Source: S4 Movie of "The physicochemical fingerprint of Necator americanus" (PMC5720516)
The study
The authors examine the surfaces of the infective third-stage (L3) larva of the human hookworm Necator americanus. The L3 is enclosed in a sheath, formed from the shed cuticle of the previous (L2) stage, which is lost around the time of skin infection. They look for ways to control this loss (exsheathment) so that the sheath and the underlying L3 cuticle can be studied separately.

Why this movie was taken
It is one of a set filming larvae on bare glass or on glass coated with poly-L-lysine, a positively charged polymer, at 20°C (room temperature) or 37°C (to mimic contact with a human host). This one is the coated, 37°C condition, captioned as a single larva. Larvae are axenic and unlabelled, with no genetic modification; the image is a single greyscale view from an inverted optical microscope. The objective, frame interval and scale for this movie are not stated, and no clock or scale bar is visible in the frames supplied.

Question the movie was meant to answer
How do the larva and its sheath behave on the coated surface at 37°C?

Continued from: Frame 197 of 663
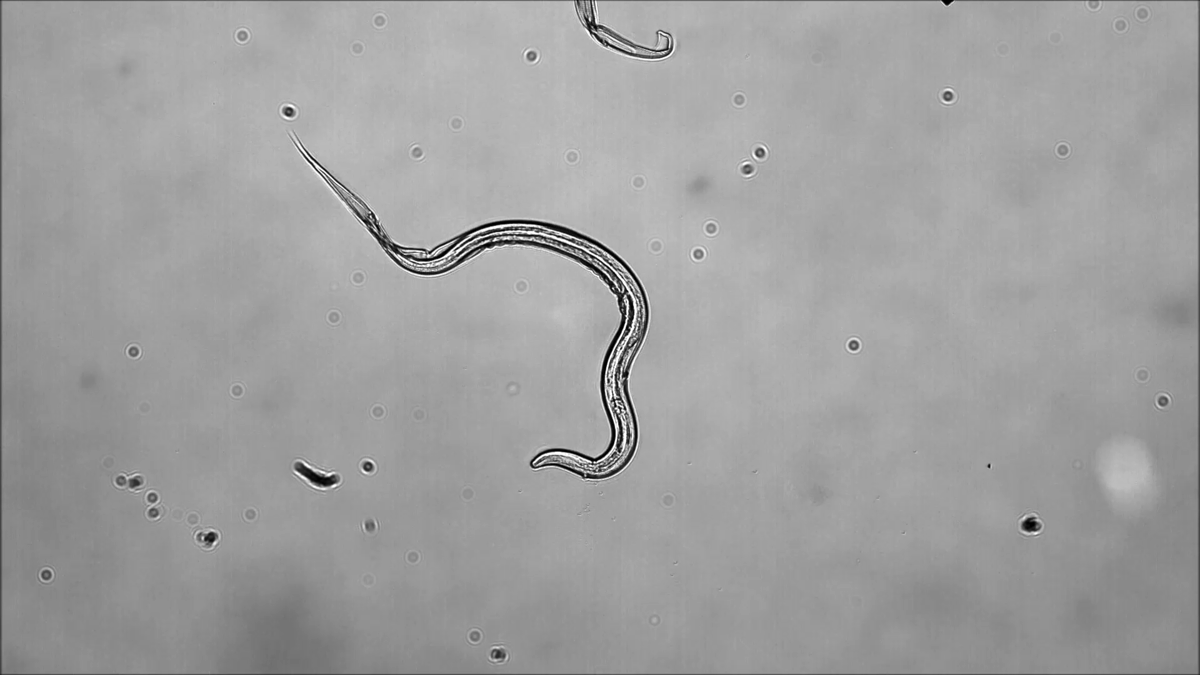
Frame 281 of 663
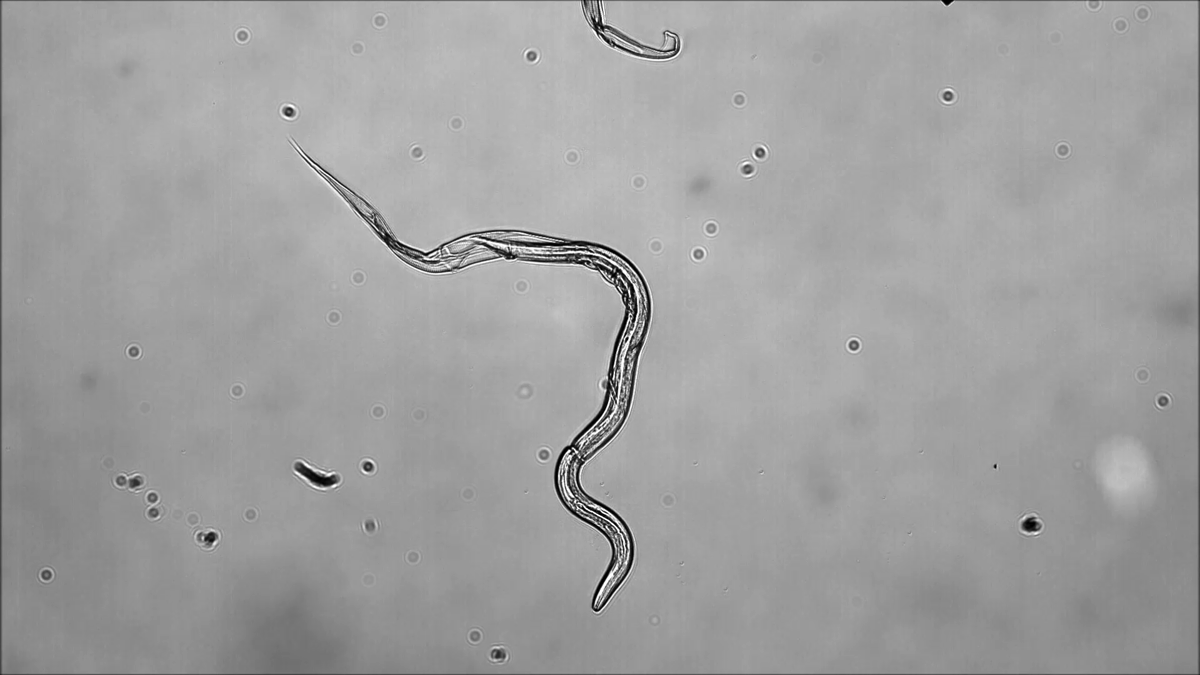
The larva is now exsheathing, crawling head first out of the old cuticle while the sheath stays behind. The stretch beyond the paired step lengthens severalfold, with a quick early gain as the head swings outward, then steadier progress. The step itself shifts only slightly, so body tissue is passing through it. That makes a torn rim far more likely than the fold left open at frames 193 and 197, though I still see no cap.

The opposite end confirms this: the larva's tail slides headward into the mid-body arch, leaving a lengthening, collapsed and wrinkled sleeve behind it.

The freed front makes new bends at the head while older ones shift tailward, so alternating longitudinal muscle contraction probably provides forward thrust. The sheathed mid-body bends less and largely threads along the existing curve. The tail sheath barely moves relative to the cast, acting as an anchor against which the larva can pull. This fits renewed adhesion to poly-L-lysine, but drag could contribute.

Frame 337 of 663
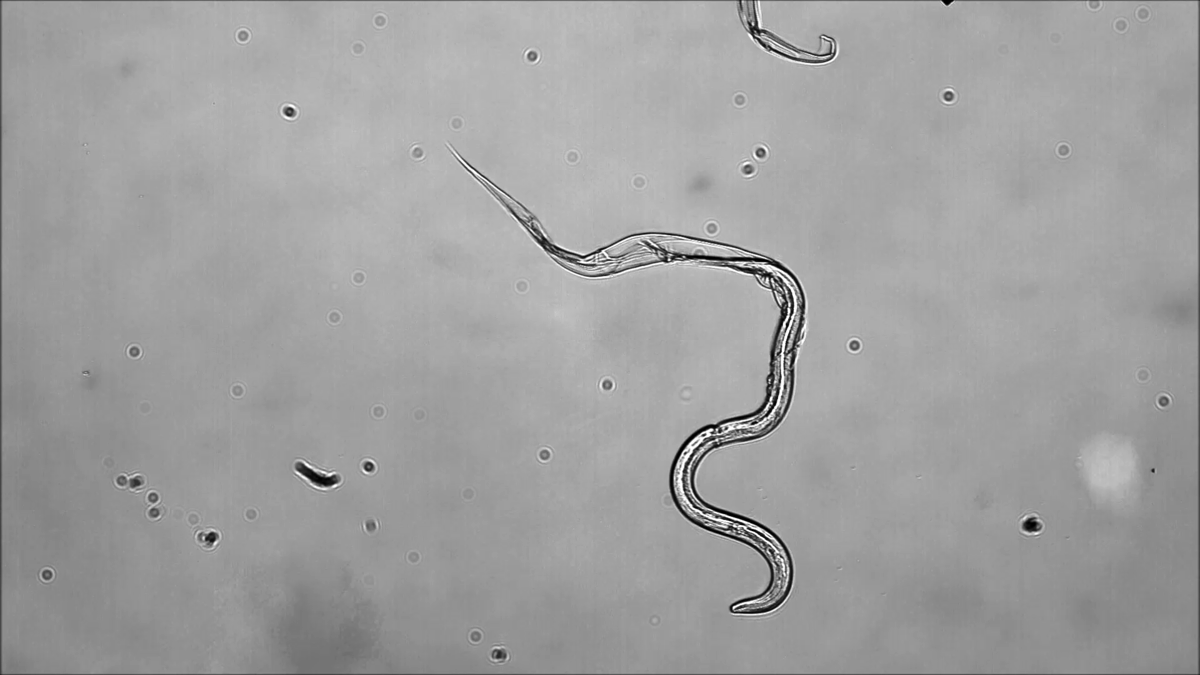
The larva is still crawling out of its old cuticle, and its tail end is now vacating the mid-body arch. The exposed front lengthens by roughly half, while the rim slips back only slightly. Toward the tail, a thin taper replaces fuller body within the sleeve, though folds hide the exact tip. Front and rear together indicate tissue sliding through the rim rather than the head simply stretching.

The free front swings one way and partly straightens, then forms a deep bend that settles against the rim while the head curls the opposite way. Such bends passing tailward probably come from alternating longitudinal muscle contraction and push the larva forward. The sheathed part still mostly follows its existing curve. Wrinkles build up along the inner side near the arch, so sliding friction is probably gathering the loose sheath.

Larva and cast shift together late on, so that jump is field movement. Relative to the cast, the tail sheath barely moves and remains an effective anchor, through adhesion, drag or both.

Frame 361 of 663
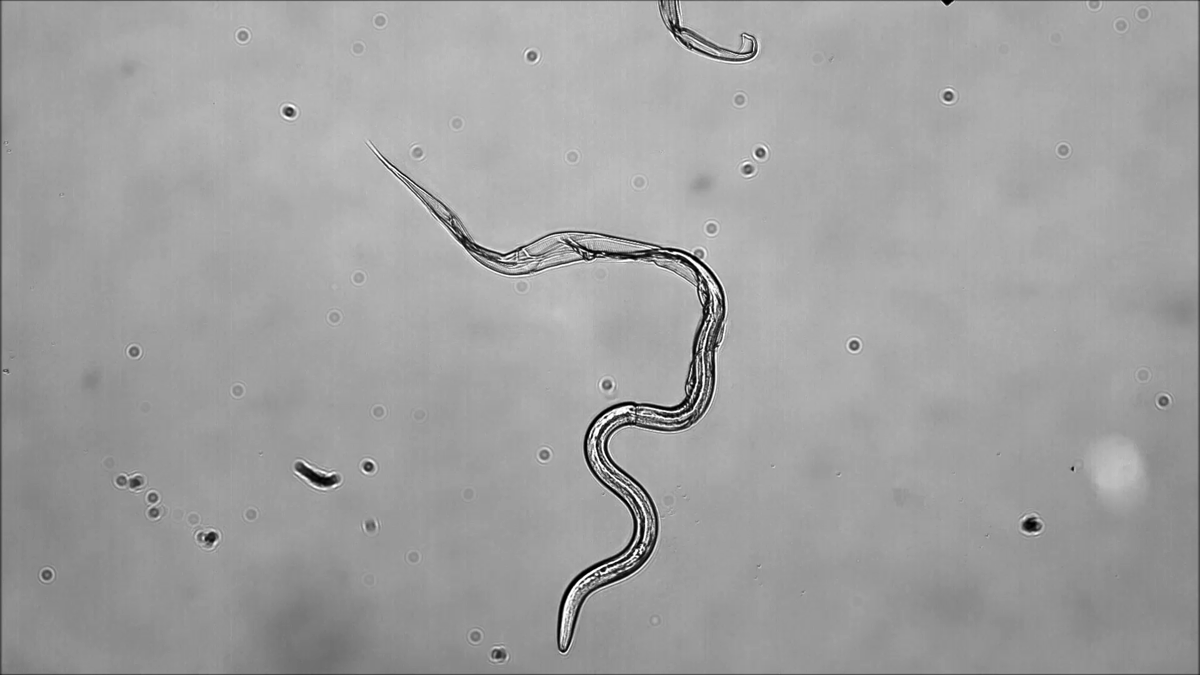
The larva is still working its way out of the sheath, but this interval brings more reshaping than escape. The head first uncurls quickly, then reaches outward more slowly, blurring briefly as it probably lifts off the glass. Meanwhile the two bends behind it shift tailward and the front one opens out. Longitudinal muscles are probably relaxing on the curled side while contraction passes backward, the pattern that gives forward thrust in nematodes generally.

The exposed front lengthens only modestly, and the rim moves slightly back, so some of this gain may be the sheath edge slipping rather than the body advancing. The tail end shows no clear withdrawal to match. The bend just behind the rim sharpens, so the wave now also deforms the sheathed part. In the arch, the body lies against the outer wall while loose sheath lifts away and smooths on the inside, suggesting that bending redistributes the folds noted at frame 337.

The tail sheath keeps its position relative to the cast as the field shifts, so the anchor still holds.

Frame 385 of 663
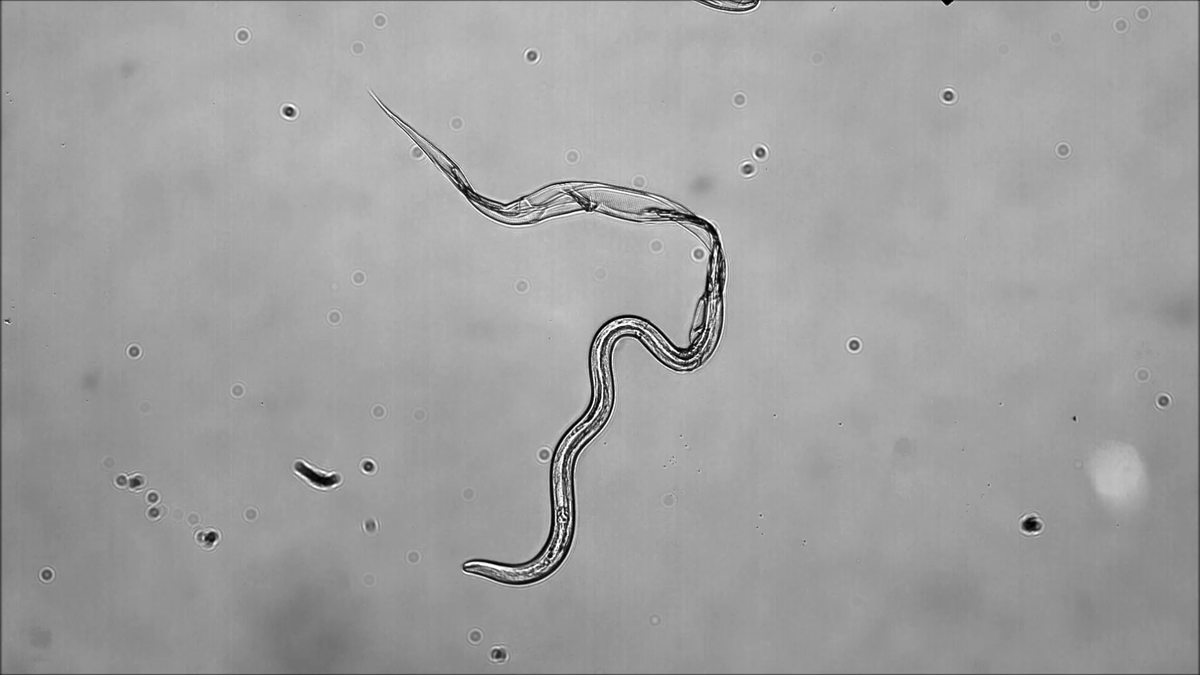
The larva is now well on the way to freeing itself: its tail end has drawn out of the sheath's arch, and only about the last third of the body remains enclosed. Full-width body at the corner of the arch thins to a fine taper and then to collapsed, sharply kinked cuticle, although folds still hide the exact tail tip. This supplies the rear withdrawal that was missing at frame 361.

The head reaches outward, nearly pauses, then curls quickly to one side, while the bends behind it shift tailward. Alternating longitudinal muscle contraction is probably driving this, with most of the body now free to push directly against its surroundings.

The rim is still visible as a fine ring encircling the body near the top of the bend, and the stretch beyond it has lengthened by nearly a fifth. Behind this ring the sheath lies smooth around the body, then crowds into folds on the inside of the next bend, so the body is probably sliding through while friction bunches the sleeve. The tail sheath keeps its place relative to the cast through a late field shift, so its anchorage still resists the pull.

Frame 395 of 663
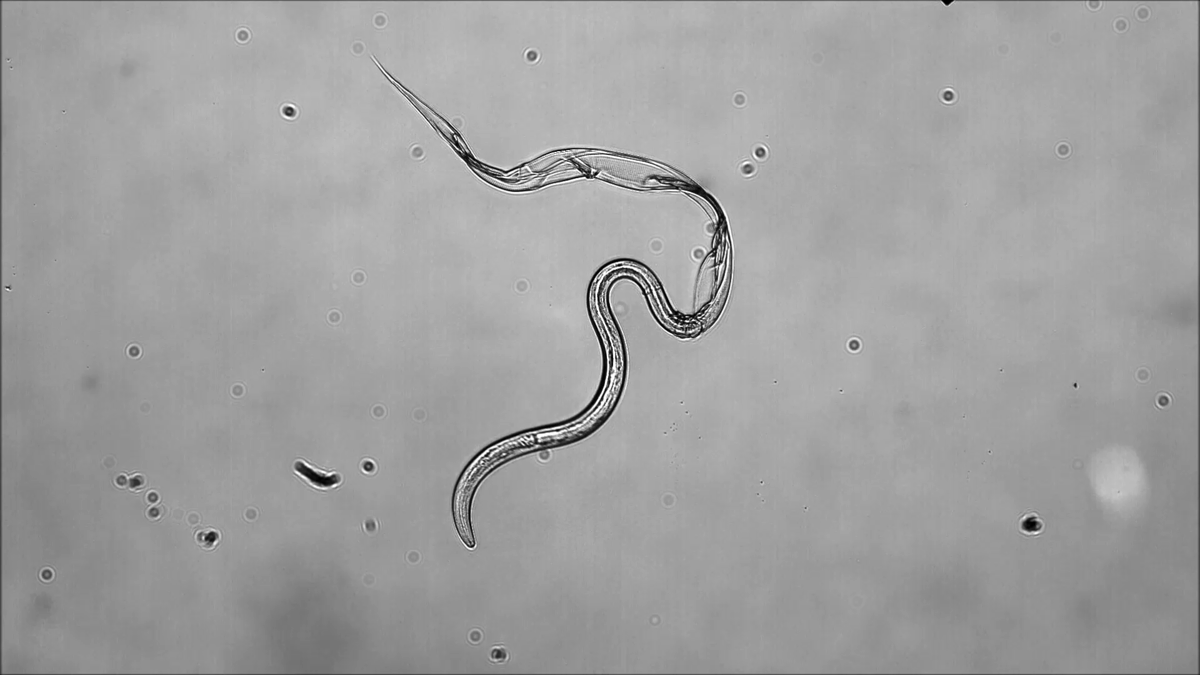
The larva is still pulling its rear out of the old cuticle, with another propulsive wave running down its free front. The head first swings partly back from its earlier curl, nearly pauses, then curls quickly to the opposite side. The bend behind it moves tailward past the probable pharynx–intestine junction and flattens the small bends in its path. This probably reflects alternating longitudinal muscle contraction producing forward thrust.

The free body between the head and the ring-like sheath rim lengthens by about one-sixth, while the ring hardly moves relative to the glass, leaving about the last quarter of the body enclosed. Meanwhile, the rear taper retreats from the arch's corner into the arm leading to the bend where the sheath is bunched, behind the rim. Together these indicate real sliding of the body through the rim. The emptied corner rounds out and a slack pocket of sheath opens on its inner side, although folds still hide the tail tip.

The cast has left view, but fine specks shift equally with the tail sheath. That displacement is therefore field movement, and the anchor still holds, through adhesion, drag or both.

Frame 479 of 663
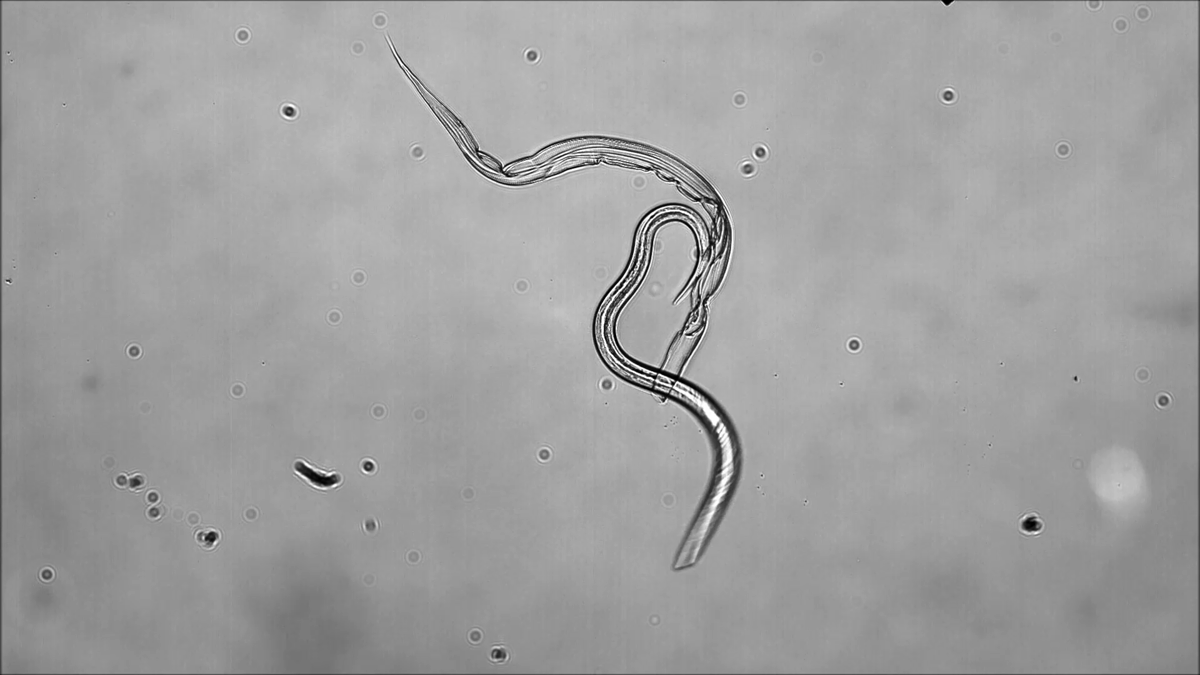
The larva completes exsheathment early in this interval: by frame 413 its whole L3 body, down to the tapered tail, lies outside the old cuticle. After a tight curl of the head and further withdrawal of the rear, the tail slips back through the rim abruptly, between frames 409 and 413, and bends across the body before settling back beside the sheath. Muscle-driven sliding probably finished the escape.

Released from the body, the sheath springs partly open. The straight tube between rim and folds, which had still gripped the rear of the larva, swings round as the kink behind it opens, and the arch fills out and smooths by frame 415. The tube has a square-cut open end, so the ring around the body was indeed the rim of an open sheath, though I still see no cap. Some folds persist behind it. The sheath's tail tip shifts slightly against fixed specks, probably recoiling as tension ends, then holds still.

The freed larva sweeps its front from side to side, finally across the sheath's mouth, blurring as it probably lifts off the glass. Its rear bend and tail barely travel meanwhile, perhaps because the rear is inactive or sticks to the poly-L-lysine or the sheath.

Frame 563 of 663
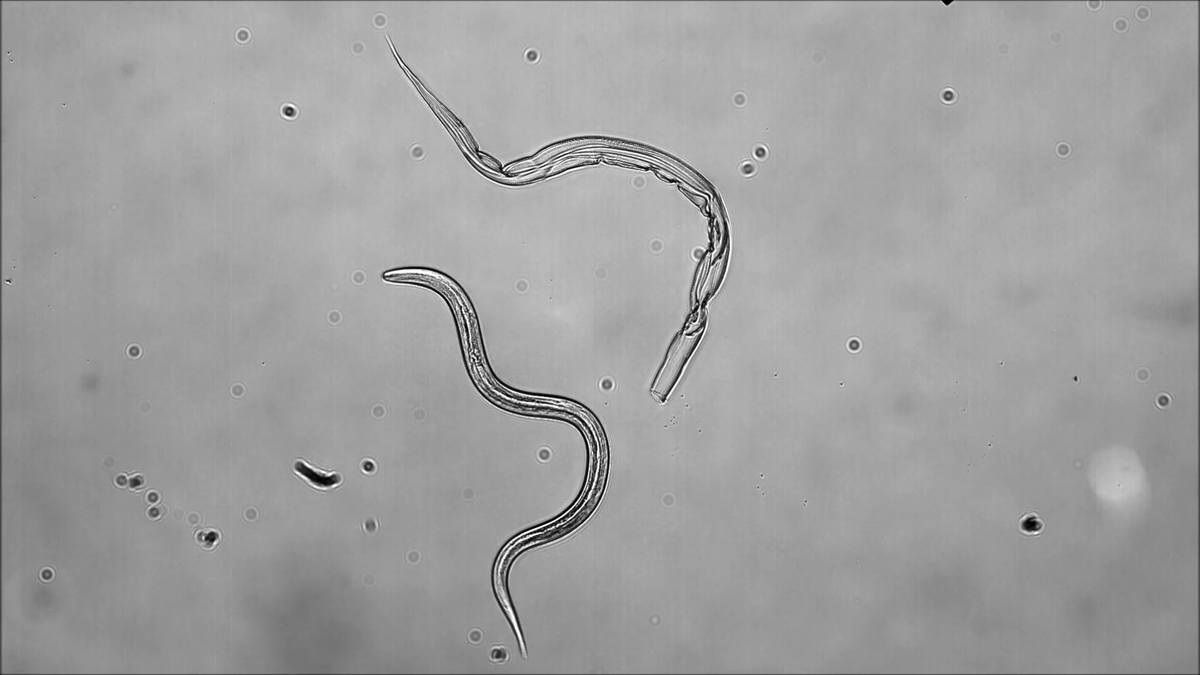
The exsheathed larva has now broken contact with its old cuticle and moves as a free L3. At first its front sweeps repeatedly from side to side, with bends passing tailward, while the rear hook stays beside the sheath. That hook then opens, the body reaches outward with the tail tip still at the sheath, and finally the tail comes away. Active bending in front of a held tail suggests entanglement or sticking, although weaker rear muscle activity could contribute.

Once loose, the larva swings about its middle, carrying head and tail in opposite directions, so this last movement is mainly turning rather than forward crawling. Alternating longitudinal muscle contraction probably drives it. The head is smooth, with no visible cap or rim.

The empty sheath stays essentially fixed relative to the specks, keeping its curve, folds and open-ended tube without muscle. It therefore holds to the glass better than the L3 does, consistent with sheath adhesion to poly-L-lysine and perhaps different surface chemistry, though the larva's thrashing also helps keep it free.

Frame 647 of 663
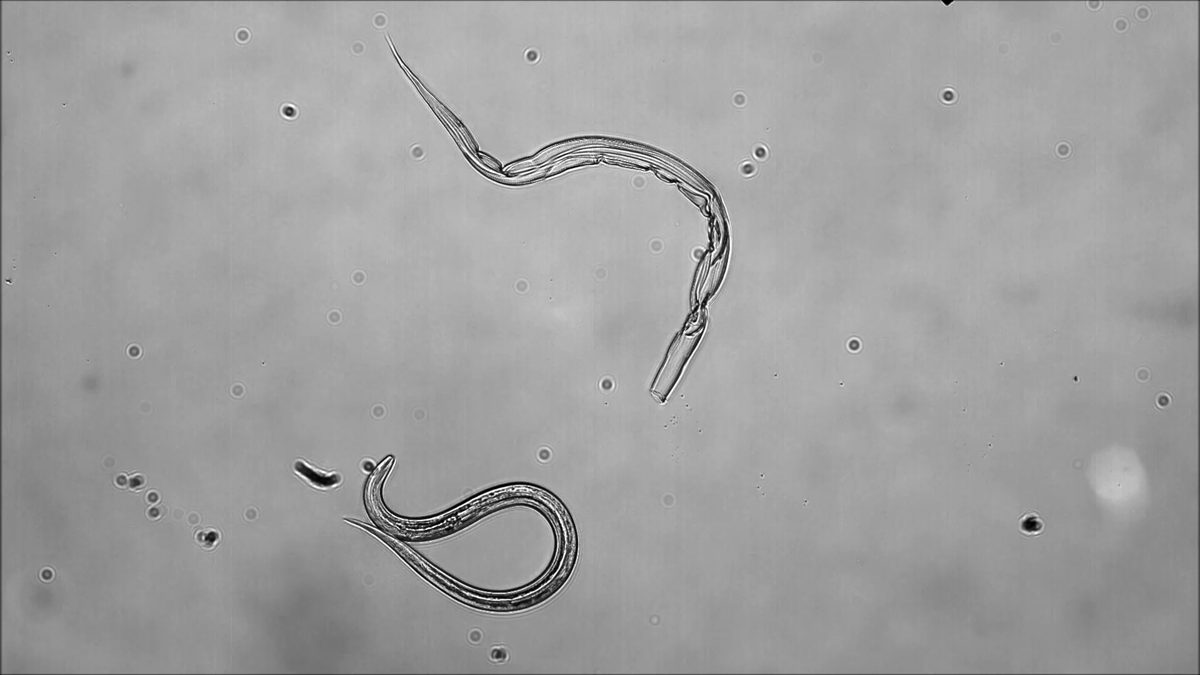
The free L3 now swims and coils vigorously close to its old cuticle, with little net travel. Its longitudinal muscles first bring head and tail together in a deep curl, then fold the body across itself. The dark, defocused crossing suggests that it has lifted off the glass and is bending in three dimensions, so the coating does not hold it down at this stage.

The body then reopens and returns to the focal plane. The head and the probable pharynx–intestine junction advance while the large mid-body bend stays almost fixed relative to the glass: tissue threads forward through the bend, as in true forward undulation. That advance soon stalls as the head curls aside and the rear bend straightens, swinging the tail beside the anterior body.

Even in tight, focused bends, the L3 cuticle shows no coarse ridges, supporting the earlier view that those were buckled sheath. The empty sheath remains fixed and unchanged, still consistent with selective adhesion to poly-L-lysine, though bare glass is needed to test that.

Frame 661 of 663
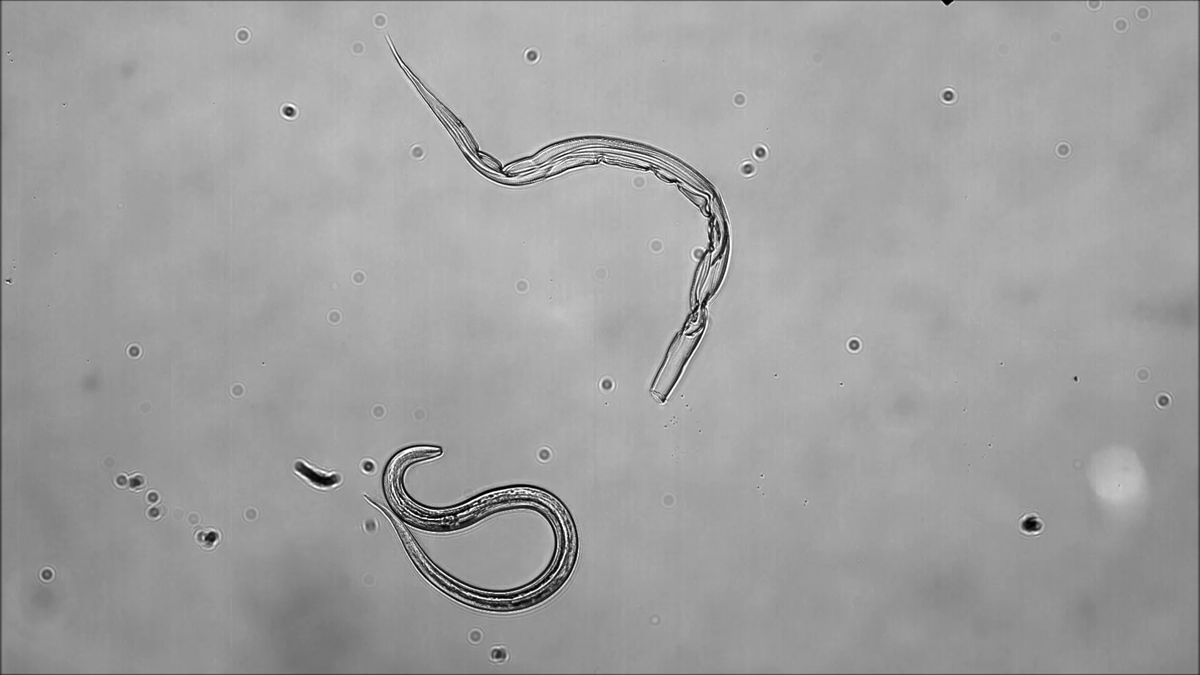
The free L3 is now probing with its head and curling its tail while the rest of the body holds still, so it gains no ground. The head turns further into its hook, away from the curve of the mid-body, probably because longitudinal muscles contract on the inner side of the hook and relax on the outer. The tail curls in toward the anterior body, partly reversing the straightening at frame 647. Both movements come mainly early, then slow almost to a stop.

The probable pharynx–intestine junction and the mid-body loop stay nearly in place. The tissue threading seen before has therefore not resumed: bending confined to the ends gives little thrust. The pause is probably behavioural, as earlier ones were, though brief contact with the coating cannot be excluded.

The empty sheath stays fixed. The movie thus ends with a mobile L3 outside a stationary old cuticle, fitting stronger sheath adhesion to poly-L-lysine. This single condition cannot separate the effects of coating and warmth.

